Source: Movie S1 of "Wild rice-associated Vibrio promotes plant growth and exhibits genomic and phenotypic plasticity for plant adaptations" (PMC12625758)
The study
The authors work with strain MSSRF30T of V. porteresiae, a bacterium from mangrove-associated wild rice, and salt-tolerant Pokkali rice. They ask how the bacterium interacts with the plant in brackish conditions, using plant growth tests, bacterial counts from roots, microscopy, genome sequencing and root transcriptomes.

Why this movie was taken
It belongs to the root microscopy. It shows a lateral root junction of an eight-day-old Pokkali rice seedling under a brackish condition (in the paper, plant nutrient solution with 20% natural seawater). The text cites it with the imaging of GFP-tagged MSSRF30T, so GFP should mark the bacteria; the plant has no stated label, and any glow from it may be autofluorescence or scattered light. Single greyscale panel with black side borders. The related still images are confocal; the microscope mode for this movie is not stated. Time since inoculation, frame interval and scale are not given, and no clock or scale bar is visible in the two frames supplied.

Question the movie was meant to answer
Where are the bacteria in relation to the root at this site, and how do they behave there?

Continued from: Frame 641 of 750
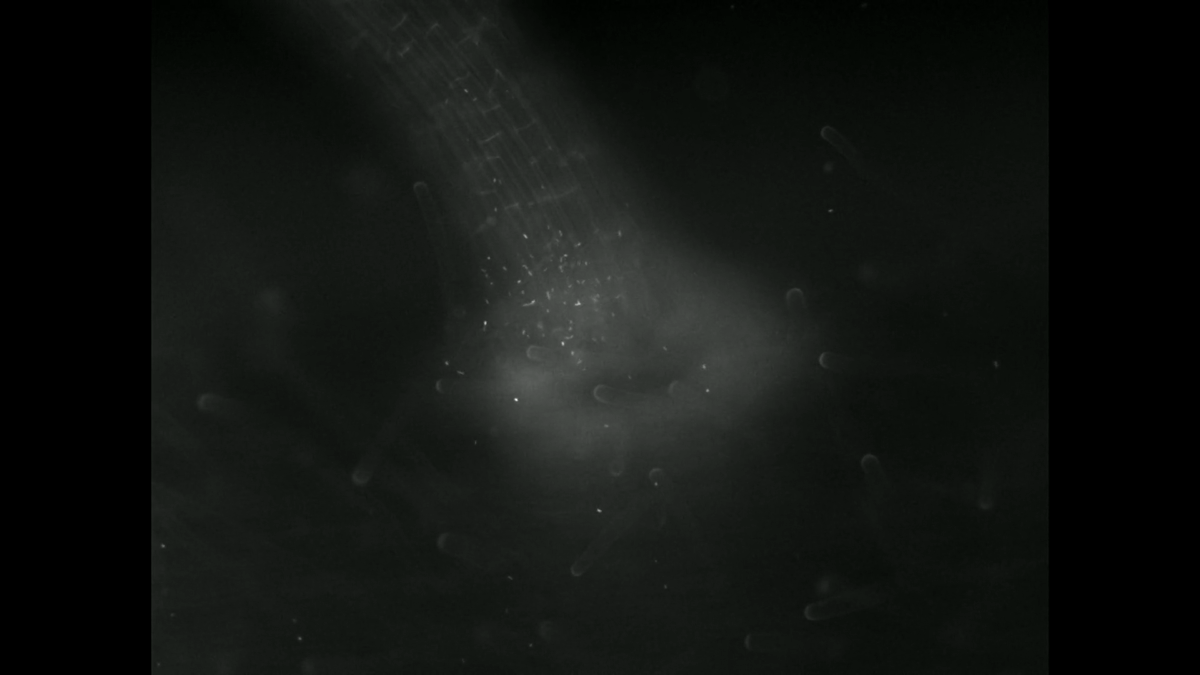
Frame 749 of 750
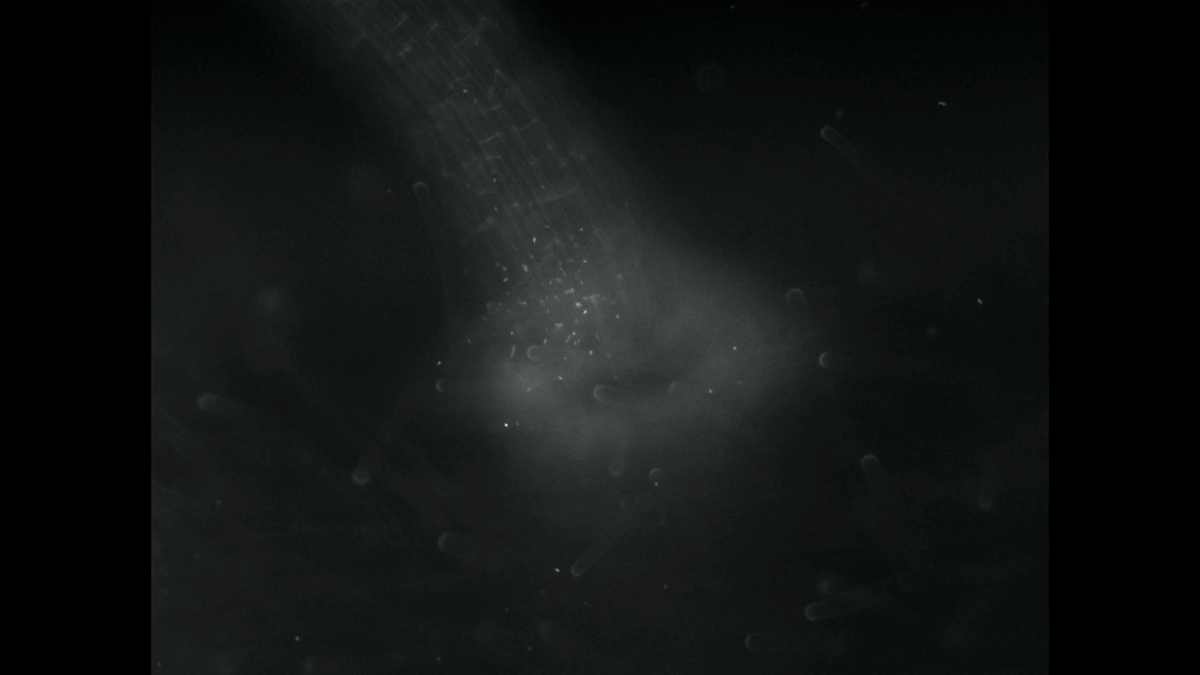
The bacteria end the movie as they began it: concentrated at the lateral root's base, but as a loose, shifting population. One cell loops on the outer flank, then swims into the cluster, another individual arrival. Near the end, a bright GFP-tagged cell below the cluster edges toward it, then turns and moves away about three body lengths. Another comes into focus and glides past a root hair tip without stopping, so contact with the plant need not lead to capture. In the fluid, one cell barely moves while two nearby take different headings, which again fits swimming better than uniform flow.

The cell at the root hair tip below the junction, some shaft cells and the rod anchored at the cluster's lower edge hold their places, consistent with adhesion or trapping. Of two bright cells across the junction, one still circles its tether point, while the other has only just swum there and paused. Rods in the cluster have regrouped without clear growth or a continuous film.

Arrivals and losses therefore probably roughly balance at a site that may be favoured by exudates or a surface crevice. Chemotaxis and crack entry remain untested here: single arrivals are seen but no net recruitment, and depth is unresolved.

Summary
The lateral root's base holds a loose population of GFP-tagged MSSRF30T whose members change while the site stays occupied. About 50 separate spots are detectable there from frame 1 to frame 749, without growth, loss or film formation; the shaft and fluid are much sparser. Most cluster cells are mobile, and free cells swim: they make straight runs, arcs and sharp reversals throughout the movie, and their displacement grows faster than a random walk's over short intervals. Neighbours' headings are uncorrelated, which argues against flow. Single cells swim into the cluster (about frames 87–131, 231–311 and 639–701) and out of it (about frames 445–525 and 537–565). Others are held. The cells on the shaft and at a root hair tip below the junction barely move in 749 frames. A rod at the cluster's lower edge, where the V at frame 9 and the L at frame 139 formed, keeps its spot but changes angle. Another held cell circles a fixed point. Real time and scale are unknown, so no speed can be given.

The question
Largely answered for this site. The bacteria concentrate at the lateral root's base, as frames 1, 139, 517 and 749 all show, while most root hair tips are bare. In rice colonised by Azoarcus olearius, lateral root emergence points are also a main site [PMC7000620]. At the junction a minority of cells stay anchored while most swim, turn, visit and leave. The movie does not show how the cluster formed, because it is there at the start, nor whether cells are on the surface or inside tissue. It therefore cannot establish chemotaxis, crack entry or biofilm formation.

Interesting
1. The cluster's size stays steady while cells cross its edge both ways. Weak, reversible retention could balance arrivals with losses. I am sure of individual arrivals and departures, less so of the balance, because tracks break in the crowded centre. Tracking photoconverted cells would measure residence times.

2. Free cells turn back sharply more often than smooth wandering would give, and tracks inside the cluster reverse more often still. Vibrio cholerae swims by runs, reversals and flicks [PMC8478464], so flagellar switching is likely; crowding, mucilage or a crevice may add to it inside. I am confident of reversals in the fluid and moderately so in the cluster, where cells can be confused. Flagellar mutants, killed cells and tracer beads, imaged in fast 3D, would separate these.

3. Being held takes different forms. Shaft cells are almost motionless, while one cell across the junction orbits a point at about a third of a body length all movie long, as a tethered cell with a turning motor would. Some points in the surrounding area, away from visible root, also stay put, so being held need not mean plant-specific adhesion. I am confident of these motions, not of the attachments. Depth stacks, gentle washing, rootless controls and motor mutants would test this.

